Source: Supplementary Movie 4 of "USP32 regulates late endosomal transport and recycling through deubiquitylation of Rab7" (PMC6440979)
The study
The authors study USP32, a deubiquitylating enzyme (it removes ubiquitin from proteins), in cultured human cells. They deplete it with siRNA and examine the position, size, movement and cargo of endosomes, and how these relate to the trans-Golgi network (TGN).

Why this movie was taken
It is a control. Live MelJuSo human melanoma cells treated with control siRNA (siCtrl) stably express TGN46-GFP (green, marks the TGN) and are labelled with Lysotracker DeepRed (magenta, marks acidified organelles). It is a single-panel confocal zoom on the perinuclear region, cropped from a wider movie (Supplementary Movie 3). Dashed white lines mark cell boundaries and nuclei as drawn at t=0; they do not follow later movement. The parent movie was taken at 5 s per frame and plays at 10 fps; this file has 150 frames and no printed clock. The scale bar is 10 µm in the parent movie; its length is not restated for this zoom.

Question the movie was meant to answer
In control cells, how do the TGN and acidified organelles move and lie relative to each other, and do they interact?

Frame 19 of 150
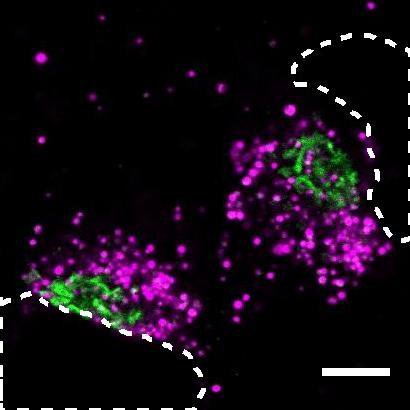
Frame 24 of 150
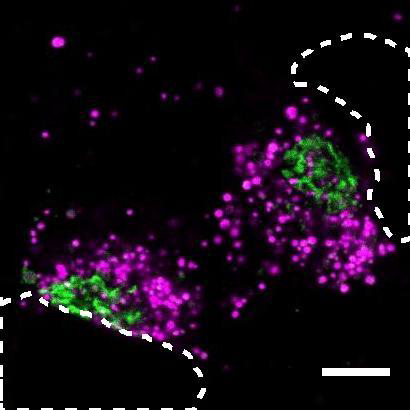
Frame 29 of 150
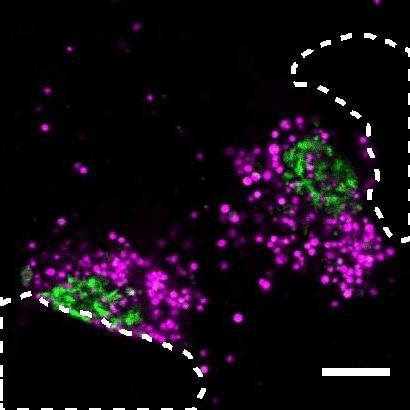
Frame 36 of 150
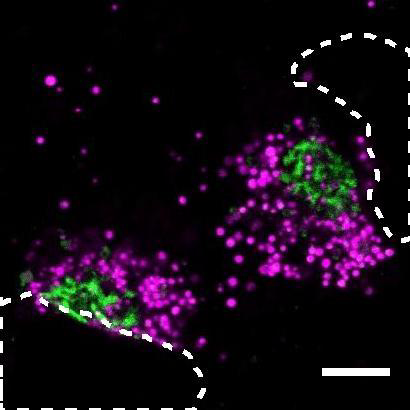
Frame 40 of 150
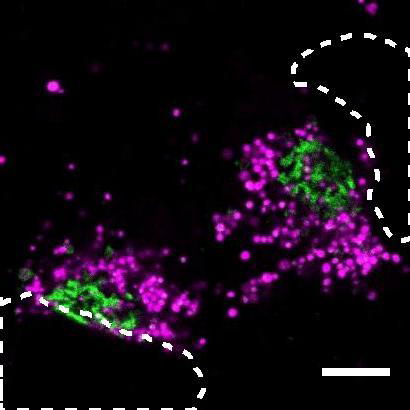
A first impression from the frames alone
Column of acidic organelles lodged inside the TGN travels with it for over 9 min. Two or three acidic organelles stand in a short, evenly spaced column parallel to a TGN46 arm in almost every sampled frame. The column stays in register with the ring as the ring moves several µm, while organelles just outside change partners within seconds. Some members look pale, so Lysotracker and TGN46-GFP overlap there. A line of separate bodies held in a TGN slit suggests a dedicated contact zone, a cage of membranes, or a pericentrosomal dock. The cause and the identity of each member are inference.

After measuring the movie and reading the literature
Three acidic organelles ride inside the Golgi ring
In 1 of 7 control melanoma cells, a straight row of three acidic organelles stayed in one gap of the trans-Golgi network for the whole 12.5-minute movie and moved about 5.5 µm with it; in all 7 cells, acidic organelles inside the Golgi outline were more often held for 3 minutes or more than those outside, though this advantage shrinks when local drift is allowed for.

What cannot be said comes first: one confocal plane with two markers cannot tell whether these organelles are caged, tethered or merely part of a sluggish perinuclear mass.

What is seen. The authors describe frequent transient interactions between the TGN and acidic organelles in control MelJuSo cells. In one of seven cells, three Lysotracker bodies instead stand in a nearly straight row beside a TGN46 arm, about 1.2 µm apart. With the TGN registered on its own green signal, they form three bands over all 150 frames, 12.5 min, while an outside strip shows wandering streaks. The TGN travelled 4.6 µm down and 3.1 µm left; all three bodies followed, with 0.2-0.35 µm rms movement in the TGN frame. The observation is real.

The first reader overstated some points. Outside organelles do not turn over within seconds: near ones dwell a median 95-185 s and far ones 30-65 s, depending on gate, against 675-750 s for the column. Pale colour is ambiguous: one body has a local green peak, but isolated outside organelles leak a similar amount. The gap is flanked on both sides only at the lower two bodies.

The row is not a special structure. Other organelles inside this TGN dwell a median 255-375 s at the two gates, and 7-11 of 48 are as steady for 9 min. In 7 of 7 cells of the parent movie, 13-27% of organelles inside the TGN are held for at least 3 min, against 0-8% just outside and 1-6% further off. Evidence also cuts the other way. When each patch may shift freely, inside still beats near in 6 of 7 cells at 30 and 60 s, but in only 4 of 7 at 120 s, and beats far in only 3 of 7 at 120 s. By 8 min, occupancy is near baseline in most cells. So some of the difference is the choice of reference frame, and all seven cells share one movie.

The preferred reading, about even odds, is passive confinement among TGN membranes that drift with the cell. General perinuclear retention is the main rival: the same cell line shows an immobile perinuclear cloud of Lysotracker vesicles held by ER RNF26. Golgi-linked Rab34 membranes slow lysosomes in HeLa, and GRASP65 mediates Golgi-lysosome apposition in keratinocytes. The behaviour is thus expected in kind.

In the passages and figures read, the paper neither plots nor mentions residence inside the TGN (Fig. 3, Fig. 6, Supplementary Fig. 3). What is left as new is small: one well-measured row in one cell, and a modest, partly frame-dependent tendency in seven. Photoactivation in 3D with Golgi dispersal would decide.

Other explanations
1. General perinuclear retention, for example ER RNF26/SQSTM1, with no Golgi role (about 25%). For: reported in MelJuSo with Lysotracker; the free-shift test weakens Golgi specificity. Against: near organelles, also perinuclear, dwell less in 7 of 7 cells.
2. A specific tether or dedicated TGN-lysosome contact (about 17%). For: sustained register; Rab34 membranes contact and slow lysosomes. Against: no tether marker, similar dwell elsewhere in the TGN, resolution far coarser than a contact; green on body 2 may be leakage.
3. Pericentrosomal dock (about 5%). Untested: no centrosome marker; the row is off-centre beside one arm.
4. Imaging artefact as the whole cause (about 3%). Against: bodies move about 5.5 µm over the sensor; discrete maxima; magenta-green correlation in the mask 0.10-0.31; tracker gives 30-65 s for far organelles. Some channel leakage is likely but does not make the bodies.
Not exclusive of the above and not excluded: members lying above or below the arms; one beaded tubule instead of three bodies; swapping of a member between 5 s frames (no drop-out seen).

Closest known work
Nearest, PMC4930482 (opened, passages): same cell line and dye; most acidified vesicles are restricted to an immobile perinuclear cloud kept by ER RNF26/SQSTM1. Same: perinuclear quiescence. Left as new: position relative to the TGN, and a row held in register with it for 12.5 min (1 cell).
PMC4893818 (opened, passages): Golgi-linked Rab34 membranes contact lysosomes and reduce Lysotracker motility in HeLa. Differs: Rab34 overexpression, image-wide correlation decay, no persistent row.
PMC11239851 (opened, passages): GRASP65-dependent Golgi-lysosome apposition in differentiated keratinocytes. Differs: dispersed Golgi, other cell type.
PMC8316374 SNX19, PMC12864862 AREL1 (abstracts only): ER tethers lower endolysosome motility. PMC7093645 (abstract only): endosome-TGN review.
No paper found on a row of acidic organelles carried inside the TGN; the search covered titles and abstracts of open papers only.

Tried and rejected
Fixed-grid autocorrelation in the TGN frame: column box 0.72/0.50/0.32 at 60/240/500 s, ring 0.39/0.16/0.03, but one of 11 equal-size ring boxes reached high values (maxima 0.52/0.43/0.30), so not decisive. Slow-anchor tracking from frame 1 carried only 3 seeds to the end in this cell, and none in 5 of 7 cells; it was replaced by seeding at frame 76 with equal settings, which favours long dwells because it runs both ways, equally for all classes. Free-shift patches cross the TGN edge and partly cut against the TGN-specific reading. A library registration failed and was replaced by explicit correlation. My first statement that inside beats near in 7 of 7 at 30 s, and that near consistently beats far, was wrong and is withdrawn. Depletion movies only viewed.

